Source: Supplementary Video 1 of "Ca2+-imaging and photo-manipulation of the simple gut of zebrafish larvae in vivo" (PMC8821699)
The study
The authors use a genetically encoded calcium sensor and light-gated channels in living transgenic zebrafish larvae to study how the gut muscles and the enteric nervous system move a bolus (an aggregate of digested food) along the gut.

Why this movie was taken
It is the basic recording of muscle activity in the distal intestine of a larva 8 days post-fertilization, fed with paramecium from day 5. The fish is SAGFF(LF)134A; Tg(UAS: GCaMP3), which expresses GCaMP3 mainly in the circular smooth muscles (green, brighter when calcium rises). The larva is anaesthetised, seen from the side and embedded in agarose, with the agarose at the anus removed so that the bolus can be expelled. Upper panel: green fluorescence merged with bright field (grey); lower panel: the fluorescence alone. Images are confocal z-projections of 7 slices. The recording lasts about 20 min and plays 50 times faster than real time; the exact interval between the frames of this file is uncertain (methods: 6 s; related figure series: 11 s). No clock or scale bar is visible in the frames supplied.

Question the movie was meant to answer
When and where does calcium change in the circular smooth muscles, and how do any changes relate to movements of the gut wall and its contents?

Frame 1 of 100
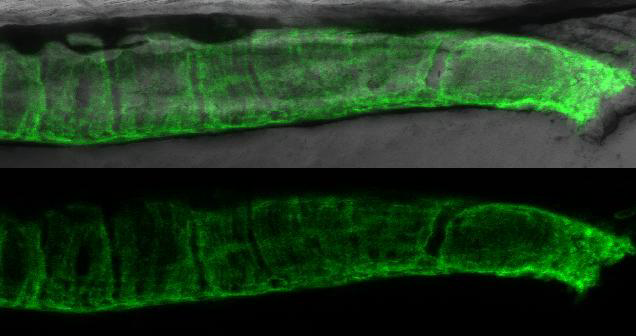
The distal intestine of this larva is a tube of absorptive epithelium wrapped by smooth muscle, with enteric neurons lying among the muscle layers. Circular muscle cells run around the tube, so shortening narrows the lumen, while longitudinal cells shorten the gut. In smooth muscle generally, a rise in cytosolic calcium activates myosin through calmodulin and myosin light-chain kinase. Enteric neurons and pacemaker-like cells normally coordinate such contractions into waves that mix or propel the contents. GCaMP3 reports the calcium step mainly in the circular layer, and the bright-field view shows the mechanical outcome, so the recording can test whether calcium rises precede, accompany or follow wall movement and bolus transport.

At this moment the gut looks relaxed: no ring of high GCaMP3 signal coincides with a constriction. Faint transverse striations fit the circular fibres, and the dark cross-bands are probably gaps in expression or folds. In bright field, dark granular contents, the likely bolus, lie headward of the last dark cross-band. The terminal segment beyond it is paler, narrower and shows no lumen outline, so it is probably empty and closed. GCaMP3 is brightest where the gut tapers to the anus, perhaps reflecting tonic calcium in a sphincter-like region, but denser expression or thicker, overlapping muscle would look the same. A single frame cannot separate these; only changes over time can.

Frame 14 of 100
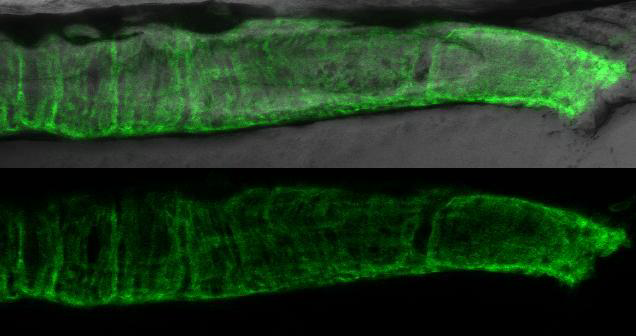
The muscular wall is active rather than simply resting: the upstream part of this segment shuttles back and forth along its length. The same pair of bright and dark cross-bands moves toward the head, back, and toward the head again, then ends nearer the anus as more rings enter from upstream. The last dark cross-band before the anus creeps slightly headward, so the wall between these landmarks is now modestly shortened. Longitudinal muscle, which GCaMP3 reports poorly here, probably contributes, as could contractions beyond the view pulling on the wall.

Contents have begun to open the terminal segment. Between about frames 10 and 14 a pale, rounded front passes the last dark cross-band, while dark granules reach the band behind it. No circular flare accompanies this, so pressure from upstream is the likelier push.

In the current frame the upstream rings look sharper and brighter, and the ventral wall there is slightly drawn in. This may be a calcium-driven circular contraction, but bunched fibres would also concentrate the GCaMP3 signal. The dark bands travel with the wall, which favours folds or expression gaps over moving calcium lows. No complete ring has closed and nothing has been expelled.

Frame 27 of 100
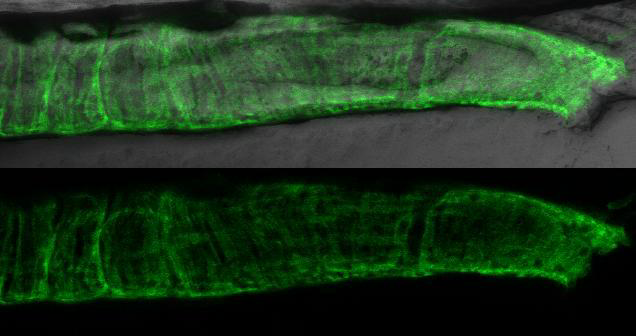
The upstream gut wall is cycling rhythmically, stretching and shortening, about once every 4.6 frames (roughly 55 s if 100 frames span 20 min). The shortening I noted earlier now looks like one phase of this cycle, because the ring's distance from the last dark cross-band lengthens and shortens repeatedly. Each cycle also swells the ventral wall, upstream first and mid-segment one to two frames later, so pulses of pressure probably travel toward the anus. Neighbouring rings largely move together, with the dorsal side swinging farther than the ventral. Longitudinal muscle, or contractions beyond the view, is therefore more likely than a calcium wave passing through these circular fibres.

The ring's GCaMP3 signal peaks briefly midway, when it stands upright and narrow, then dims without closing the lumen. That could be a local calcium rise or a fold seen edge-on. Meanwhile the contents do advance: the pale front moves about half a gut width through the terminal segment toward the anus. Dark granules cross the last cross-band around frames 16 to 18, then hold there. Transport has therefore begun without a strong circular calcium rise. The anus expels nothing visible.

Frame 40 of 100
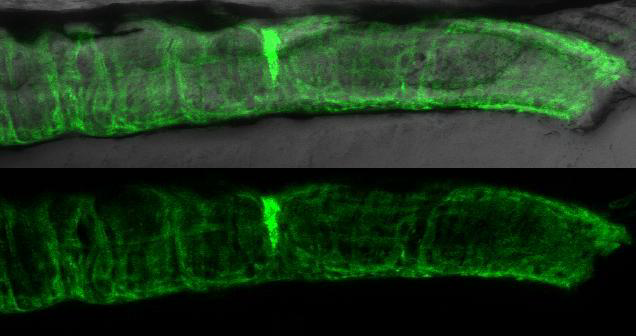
A small group of circular muscle cells has undergone a strong, local calcium rise, the first one here that clearly exceeds the folding of a moving wall. Midway along the segment, GCaMP3 appears faintly at the dorsal wall at frame 34 and is unmistakable by frame 35. It broadens through frame 40 while staying near the same place, as the dorsal wall pinches inward beside it. This fits a sustained partial contraction, although gathered fibres may add brightness; the signal fades before reaching the ventral wall, so a closed ring is not shown.

The granular bolus, which had waited at the old cross-band, steps forward again by frames 32 to 33, just before the flare can be seen. It then moves faster, gaining a further fifth to a quarter of a gut width between frames 36 and 40, and the terminal segment widens ahead of it. The flare therefore did not start this advance, but may add to it or block backflow. Distension by the moving contents could instead have triggered the flare. Upstream shuttling continues, and nothing is expelled.

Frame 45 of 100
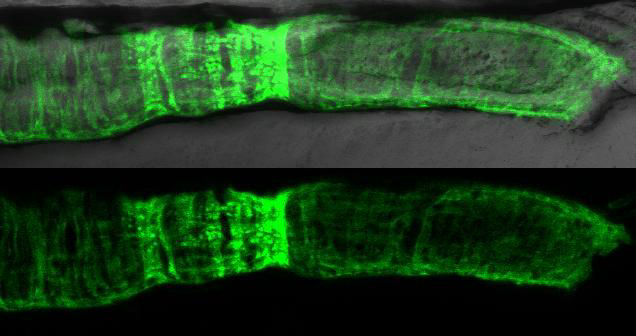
The circular muscle has moved from a local, partial calcium rise to a coordinated contraction behind the bolus. The dorsal flare stays partial through frame 41, but by frame 42 GCaMP3 spans the visible wall from dorsal to ventral. A separate band upstream brightens at the same time, and by frame 45 the muscle between them has lit up, cell by cell. Both walls draw inward at the main ring, so calcium is now clearly coupled to constriction, although closure of the lumen is not directly visible.

Recruitment mainly fills in headward of that ring, while its anal edge advances little, so this is not yet a single wave sweeping toward the anus. Spread through gap junctions or shared enteric excitation could produce it. The downstream muscle stays dim as the granular bolus pushes closer to the anus, consistent with squeezing from behind into relaxed gut; dimness alone cannot show active inhibition. Nothing is expelled.

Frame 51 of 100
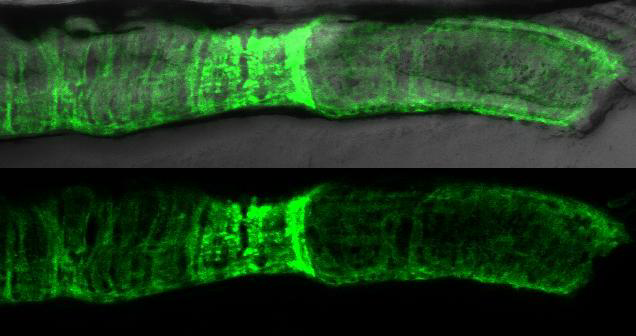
The contraction is now relaxing from its headward end while the circular muscle at its anal edge stays active, so the active zone shortens and its centre shifts toward the anus. GCaMP3 is most intense around frames 46 to 47, filling the muscle behind the front. The upstream band then fades by frames 47 to 48, and signal behind the front becomes patchy. That band can be followed beside the same dark gap, so its cells have probably lowered their calcium rather than moved away.

At the front, thin rings beyond the old edge brighten from frame 47, and the terminal ring remains strongest and constricted. Measured from the dark gap, however, this advance covers only a ring or two; much of the apparent progress is wall shifting anally and partly recoiling at frame 50. Calcium clearance upstream with local recruitment ahead could begin a peristaltic sequence, though a stationary contraction relaxing unevenly remains possible. The muscle around the bolus stays dim, while the bolus itself travels: its leading granules reach the closed anus by about frame 47, and its dense core has moved more than a third of a gut width since frame 45, slowing by frame 51. Contraction behind and dim muscle ahead therefore accompany real transport. Nothing is expelled yet.

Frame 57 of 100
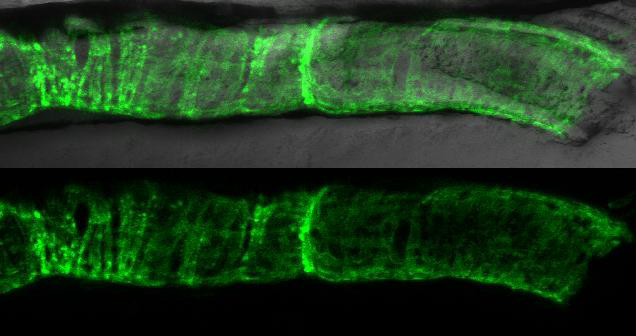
The first contraction is collapsing into a narrow ring while a second calcium rise recruits circular muscle farther upstream. Behind the anal-side ring, GCaMP3 fades from the headward end from frame 53, and the wall there widens again. The ring itself thins but stays put, so my suggestion of a beginning peristaltic sequence weakens: for now, this is a stationary contraction relaxing unevenly. Its persistence may limit backflow.

Upstream, the wall first shifts and bulges at frame 54. Rings beside the familiar dark gap then brighten sharply at frame 55, and activity spreads to fibres on the gap's anal side by frames 56 to 57, as the ventral wall draws in. Because the same cells brighten beside a fixed landmark, a real calcium rise is likely, though bunching adds to it. Stretch could have triggered this contraction, but that is a guess.

The anus is opening and expulsion begins. The tissue closing it loses its sharp edge at frames 55 to 56, and by frame 57 granular material streams past the ventral lip. The dense core of the bolus, nearly still until frame 54, moves a third of a gut width toward the anus by frame 57. No new calcium rise appears beside it, so pressure from upstream meeting an opening outlet is the likelier cause.

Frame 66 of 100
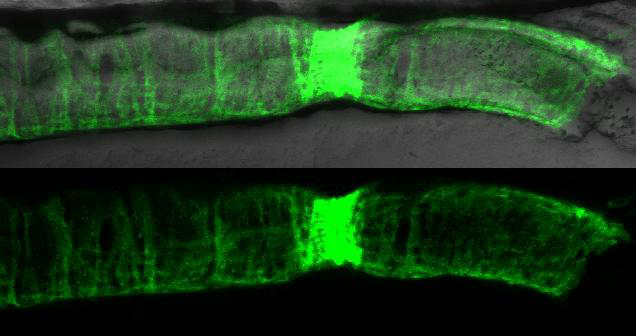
The gut has expelled the front of the bolus, and its circular muscle has relaxed and then fired again, far more strongly. Granules pour through the open anus at frames 57 to 59 and then lie outside as a clump continuous with the contents within. The dense core advances nearly two-fifths of a gut width between frames 57 and 59, then stalls just inside the anus. The flare that follows therefore did not drive this expulsion. A small spot at the dorsal anal margin rises to saturation around frames 60 to 66, perhaps a few sphincter or wall cells responding to the passage.

The upstream GCaMP3 rise dims from frame 59 to 63 and the old ring fades almost to background, so that second rise did not visibly sweep down to it. By frame 65 cells at the old ring's site flare, reaching ahead along the dorsal and ventral walls; by frame 66 a saturated block spans the tube and both walls draw in. Because the dark gap nearer the anus stays put, fibres that were dim have genuinely been recruited. Upstream muscle stays quiet, unlike the first contraction's headward filling, so propulsion is again plausible; cell coupling or enteric excitation could drive it.

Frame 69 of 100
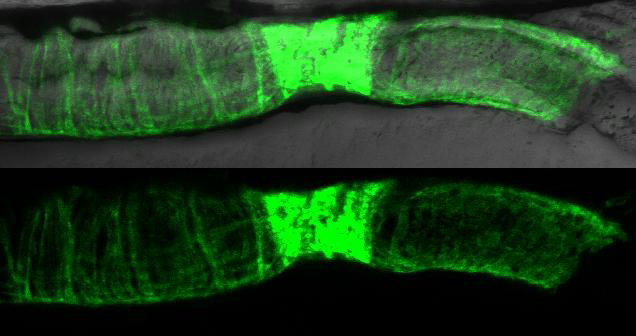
The contraction is spreading both ways through the circular muscle, so it is not a purely anal-going wave. GCaMP3 first fills the patchy rings on its headward side while the anal front holds still (frame 67). From frame 68 the front also advances, dorsally first, almost to the dark gap. Part of that approach is passive, because the gap itself shifts headward. This corrects my claim that the flare was heading toward the anus: it resembles the first contraction's headward filling, with further anal recruitment.

The constricted region has lengthened without becoming clearly narrower. The tube just upstream bulges ventrally, so contents may have been displaced headward, although longitudinal shortening could do the same. By frames 68 to 69, dim patches open within the once-uniform block, so some early-activated cells are probably already clearing calcium; saturation hides smaller differences.

Muscle around the bolus stays dim. The ventral anal lip retracts slightly headward, perhaps pulled by longitudinal shortening. The dense core does not move measurably and stays just inside the open anus, with the expelled granules outside, so this strong contraction, centred well upstream of the core, adds no clear expulsion.

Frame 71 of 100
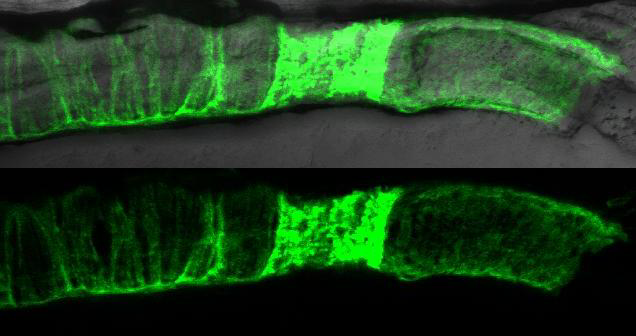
The main contraction has stopped spreading and is relaxing unevenly while the wall carries it toward the anus. Its anal edge moves with the neighbouring dark gap, so most of this apparent progress is passive. Across the headward half, the small dim patches can be followed and enlarge in place, so these muscle cells are probably clearing calcium. One ring joins the headward edge at frame 70, but the anal-edge cells stay saturated. The first contraction also lost its headward signal first, so this asymmetry recurs, perhaps reflecting sustained excitation or slower clearance at the anal edge.

The ventral bulge upstream flattens as the wall there draws in. By frame 71, paired rings brighten and converge ventrally; this may be a new calcium rise, but gathered fibres could look the same. The ventral notch at the main block becomes shallower, partly because the tube shifts ventrally, so its force is not clearly lost. The dense core of the bolus barely moves inside the open anus, and no further material visibly joins the granules outside.

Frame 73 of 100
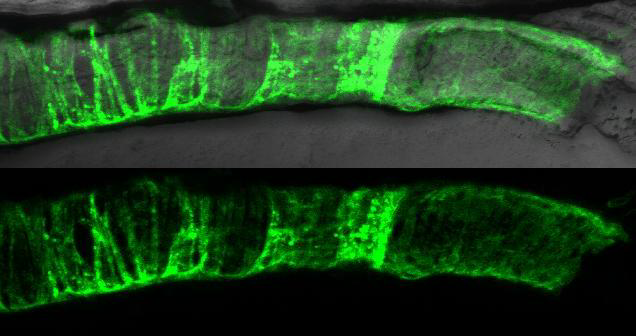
The circular muscle is ending its main contraction while a separate calcium rise recruits fibres farther upstream. In the headward half of the old block, GCaMP3 falls within two frames (about 24 s if the file spans 20 min) from near-saturated to scattered bright cells, as the dorsal wall there moves outward. Only a narrow anal-side band and a faint headward rim persist, so the lag in calcium clearance seen before is now much clearer.

Upstream, the paired rings brighten further at frame 72, along with fibres beside the familiar dark gap, and by frame 73 patchy activity extends headward past it. Bunching alone cannot explain so many rings brightening, so the ambiguous signal at frame 71 was probably a real calcium rise. Muscle between the two active zones stays dim, arguing against a continuous wave; separate enteric excitation or stretch could have triggered it.

The upstream wall slides headward and ventrally without clearly narrowing, so this rise is not yet visibly propulsive. The bolus stays put.

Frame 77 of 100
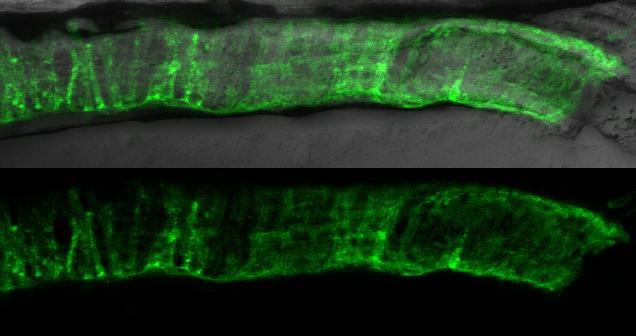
The main contraction finally relaxes, while a small group of muscle cells beside the bolus shows a new calcium rise. GCaMP3 in the persistent anal-edge band holds through frame 74, drops sharply at frame 75 and leaves only scattered bright fibres by frame 77; the ventral wall there eases outward. Late clearance, rather than anal travel, therefore ends this contraction.

On the ventral side of the bolus compartment, GCaMP3 is faint at frames 74 to 75, then brightens into a thin, partial ring as the wall notches inward. This muscle had stayed dim, and the ring persists in place, so a real calcium rise is likely, though a fold would add to it. Bolus stretch or enteric input could be the trigger.

Upstream, the ventral wall draws in mostly by frame 75, narrowing the tube at the headward end, so the earlier rise may have had a delayed mechanical effect; tilting of the gut could contribute. Its rings then dim as the dark gap slides headward. The bolus is not visibly displaced.

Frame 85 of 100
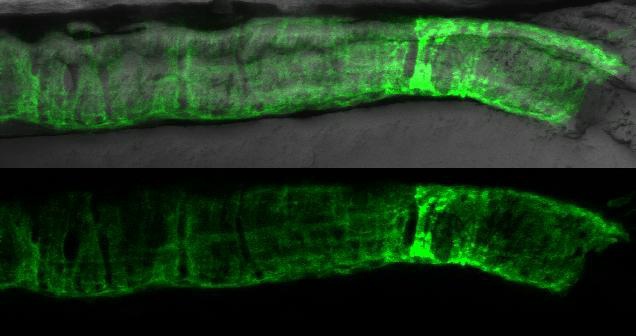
The circular muscle now contracts beyond the dark gap that bounded the earlier main contraction, recruiting cells around the headward end of the remaining bolus. Through frame 82 the old block fades to background and the upstream rings dim. Meanwhile, the partial ventral ring beside the bolus brightens and extends dorsally as a beaded line, strengthening the case for a real calcium rise. Between frames 82 and 84 (about 24 s or less), GCaMP3 flares from dorsal to ventral wall just anal to the gap. This strong ring appears headward of the weaker one, with dimmer muscle between them, so recruitment is patchy rather than one smooth anal-going wave. Stretch by the bolus or shared enteric excitation could produce it.

The ventral outpocketing beside the gap is drawn in, but lumen closure is not shown. The gap and ventral ring both shift anally, so the wall is moving too. Fibres headward of the gap brighten modestly. Expulsion is resuming: after about 20 still frames, the dense core moves toward the anus from frame 82, by about a seventh of a gut width by frame 85. The granules already outside are pushed farther away. The core starts as the new contraction builds, so their order is not resolved.

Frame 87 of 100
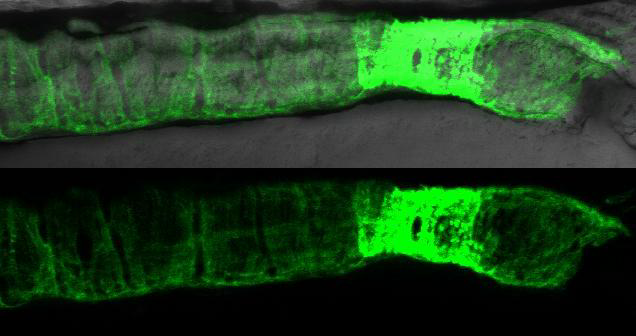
The circular muscle has fused its separate calcium rises into one strong contraction at the bolus's headward end, and the rest of the dense bolus is leaving the gut. At frame 86, GCaMP3 nearly saturates around the dark gap as the dark core reaches the anal margin. By frame 87 the core crosses it: the terminal compartment clears and a smooth dark mass appears just outside, displacing the earlier granules. Contraction and expulsion thus coincide, with an open outlet ahead.

By frame 87, the quiet muscle between the first ring and the weaker ventral ring has largely filled in, and a partial, ventrally stronger band appears farther headward. Upstream landmarks move toward the anus while the active edge moves the other way, so new cells are being recruited rather than carried. The anal edge scarcely advances, repeating the two-way filling seen before rather than a peristaltic sweep; coupling between muscle cells or shared enteric excitation could explain it.

The gap shrinks to a small oval as fibres around it light up, so part of it was probably dim muscle. The ventral wall draws in under the block, and the terminal compartment rounds up just beyond it, consistent with contents squeezed anally. The wall between the upstream landmarks and the gap shortens, suggesting longitudinal contraction or pulling.

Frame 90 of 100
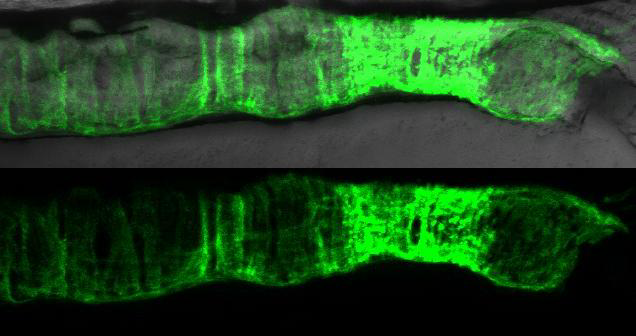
The circular muscle holds its contraction behind the terminal compartment and recruits more fibres headward, while a second calcium rise narrows the gut farther upstream. The partial band at the block's headward edge fills dorsally by frame 88. At frame 90 fibres beyond it light up while the small dark oval stays nearly put, so this is recruitment, not transport. Within the block, GCaMP3 becomes patchier by frame 89 and partly recovers at frame 90, so lasting relaxation is not shown.

Upstream, the wall first slides anally. Two rings flanking a dark gap brighten at frame 89, and by frame 90 they and a third ring are intense as the ventral wall draws in, favouring a real calcium rise over bunching alone. The dimmer muscle between the two active zones bulges dorsally and ventrally, probably around displaced contents. That pattern suits segmental squeezing or mixing better than one anal-going wave. Stretch from the bulge could help recruit its borders.

The dense core of the bolus is now outside: from frame 88 a dark mass fills the space beyond the anus, and the compartment within holds only a paler, rounded residue. Expulsion was largely complete before these upstream rings fired, so they did not drive it.

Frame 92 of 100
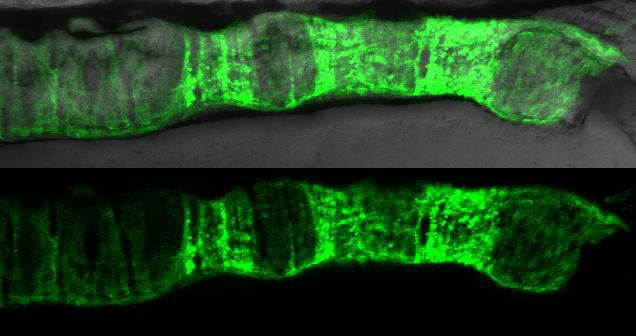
The main contraction is splitting: calcium falls in the middle of the block while new circular fibres are recruited at its headward edge. Just headward of the small dark oval, GCaMP3 dims from frame 91, dorsally first, leaving scattered bright cells by frame 92, and the ventral wall beneath eases outward. This relaxation now looks genuine, whereas the patchiness at frame 89 was inconclusive. The fibres beside the terminal compartment stay bright, so late clearance at the anal side recurs. Faint rings beyond the headward edge become a full band as the oval drifts anally, so activation moves opposite to the wall, briefly resembling a retrograde wave.

The upstream rings slide headward together, and muscle on their anal side fills in as the walls draw inward. Both active zones thus encroach on the dim bulge between them, which shortens, supporting segmental squeezing or mixing; stretch of the bulge's borders remains a possible trigger. The expelled core shifts only slightly farther outside the anus, while the paler residue stays rounded within the terminal compartment. This activity therefore acts mainly on contents still upstream.

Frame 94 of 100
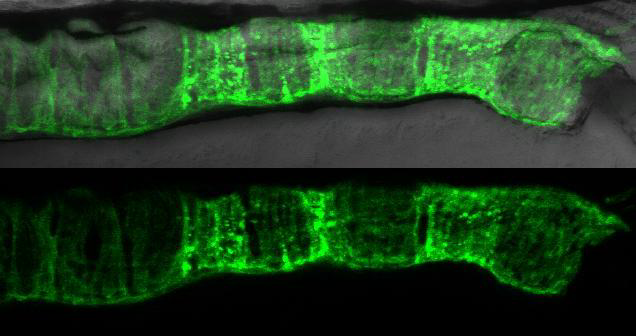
The main contraction is now relaxing throughout, leaving one narrow ring of active circular muscle at its headward edge. GCaMP3 falls almost to background in the middle of the block. The cells beside the terminal compartment go from near-saturated to patchy within two frames (about 24 s if the file spans 20 min), so late anal-side clearance recurs. The headward band loses its anal-side cells, and what remains shifts headward with neighbouring wall landmarks. The brief retrograde recruitment I noted has therefore stopped, and this movement is passive.

Upstream, the rings also dim and become patchy. The bulge between the two active zones collapses, losing about a fifth of its frame 90 width, although its own muscle stays mostly dim, while the ventral wall of the relaxing middle segment eases outward. Contents have probably passed anally through a still-open ring into this softer segment, although escape headward or wall recoil could also flatten the bulge. The expelled mass outside and the residue in the terminal compartment stay in place. After the expulsion, this late squeezing therefore looks like local redistribution of what remains upstream.

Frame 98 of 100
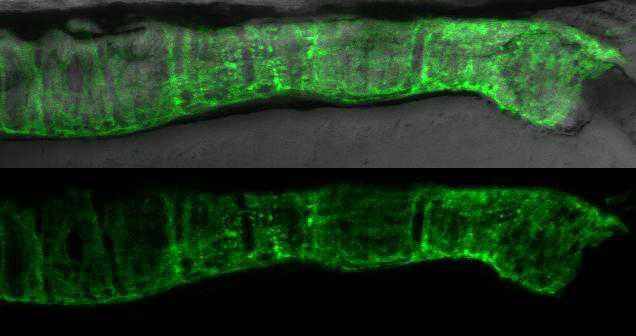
The circular muscle is ending both contractions, leaving only scattered cells with raised calcium. Upstream, GCaMP3 falls steadily from frame 95 in rings that can be followed beside the dark gap, while the distance from the outermost ring to the gap lengthens. This fits loss of active shortening, though pulling from beyond the view could also stretch the wall. The muscle on the gap's anal side, which lined the former bulge, lights up briefly as separate cells around frames 95 to 96, then fades. The tube here nevertheless keeps narrowing as calcium falls, to about two-thirds of the bulge's width by frame 98. Emptying, or force outlasting the calcium rise, could explain this. The middle band thins to a few bright spots by frame 98, and the soft segment beyond it sags slightly ventrally, perhaps holding redistributed contents.

Calcium also declines beside the terminal compartment, whereas GCaMP3 around the compartment itself becomes modestly brighter. This could be weak recruitment, or fibres gathering or coming into better view after the bolus left. The residue's headward outline blurs and tapers headward, so it may be spreading back into relaxing gut. The expelled mass stays outside the anus.

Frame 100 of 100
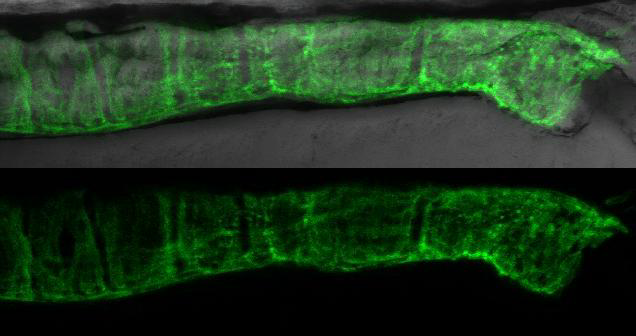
The circular muscle is returning to its quiet calcium state. The last scattered cells in the middle band fade further between frames 98 and 100, leaving thin, faint rings that probably reflect baseline calcium and denser expression. The dark gap near the terminal compartment again spans most of the tube, supporting my idea that the fibres that had narrowed it were transiently active muscle.

Movement and shape outlast this decline. The upstream rings slide headward together, farther than those in the middle, so the wall between them lengthens without a new calcium flare; relaxing longitudinal muscle or pulling from beyond the view could do this. The middle of the segment stays narrow, so low calcium does not yet mean a refilled tube. The modest signal around the terminal compartment persists.

Across the recording, strong calcium rises coincided with local narrowing, while much lengthwise shuttling occurred without them. Contractions spread both ways, yet net transport was toward the anus. The bolus left in two steps: its granular front as the anus opened late in the first contraction, and its dense core as the third fired directly behind it. The second, strongest-looking block moved it little, so position relative to the bolus and an open outlet probably mattered more than signal strength.

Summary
Circular smooth muscle narrows the gut when its calcium rises, while longitudinal muscle and enteric neurons also shape movement. Times assume 100 frames in 20 min. The wall cycled lengthwise about every 55 s, and each ventral swelling travelled toward the anus. Contents entered the terminal segment from about frame 10, before any strong flare. A partial calcium rise at 6.6 min (frame 34) grew into a full band by about 8 min (frame 42), then shrank to one ring by 11 min. During it the bolus reached the anus (by frame 47). The anus then opened, and the granular front was expelled at about 11–12 min (frames 57–59). A stronger contraction began near the old ring at about 13 min (frames 65–66), spread both ways and cleared by 15 min, moving the bolus little. A third began beside the bolus at about 16–17 min (frames 82–84), spread mainly headward and faded by 19–20 min; as it fired, the dense core left the gut (frames 86–88). Separate upstream rises began around frames 55, 71 and 89. A paler residue stayed inside.

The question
Largely answered for timing and place, less for cause. Circular-muscle calcium rose in local bands that began in mid-segment (frames 34–51, 65–71) or at the bolus's headward end (82–90), with separate upstream activity. Strong bands usually coincided with drawn-in walls (45, 66, 90), and walls often eased as calcium fell (75–77, 92–94). Coupling was loose: the band lengthened without clear further narrowing at frame 69, upstream narrowing lagged its rise (73–75), and mid-segment stayed narrow after calcium fell (98–100). Much lengthwise movement had no matching calcium flare (14–27, 98–100). Transport depended on more than calcium. Contents began to move before the first flare and moved faster while it grew (36–47). The first expulsion accompanied anal opening, a persisting ring and an upstream rise, without a new rise beside the bolus. The second coincided with a contraction directly behind the bolus. Saturation and fibre bunching limit comparison.

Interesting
First, the three strong contractions involved progressively more anal muscle (frames 51, 71, 90), each filling headward at some stage, as the bolus moved ahead. Excitability may follow the bolus through stretch or enteric input; in rabbit colon, distension evokes contraction orally and relaxation anally (PMC3997013). Confidence is moderate for the pattern, low for the cause, with one fish and three events. More larvae, controlled gut distension and neuronal block with tetrodotoxin could test this.

Second, the large mid-segment contraction (65–75) left the bolus almost still, whereas the third, adjacent one expelled its core. Position and outlet opening may matter more than calcium level. Confidence is high for the movement, low for the cause. Imaging the anal muscle with an unsaturated sensor, and activating muscle at set distances from the bolus, could test it.

Third, dim muscle between two active zones bulged at frame 90, collapsed by 94 and narrowed further by 98 as calcium fell, suggesting local squeezing of remaining contents. Confidence is moderate to high for the shape change, low for flow. Fluorescent particles in the lumen would reveal flow; a longitudinal-muscle calcium reporter could separate wall shortening from displaced contents.

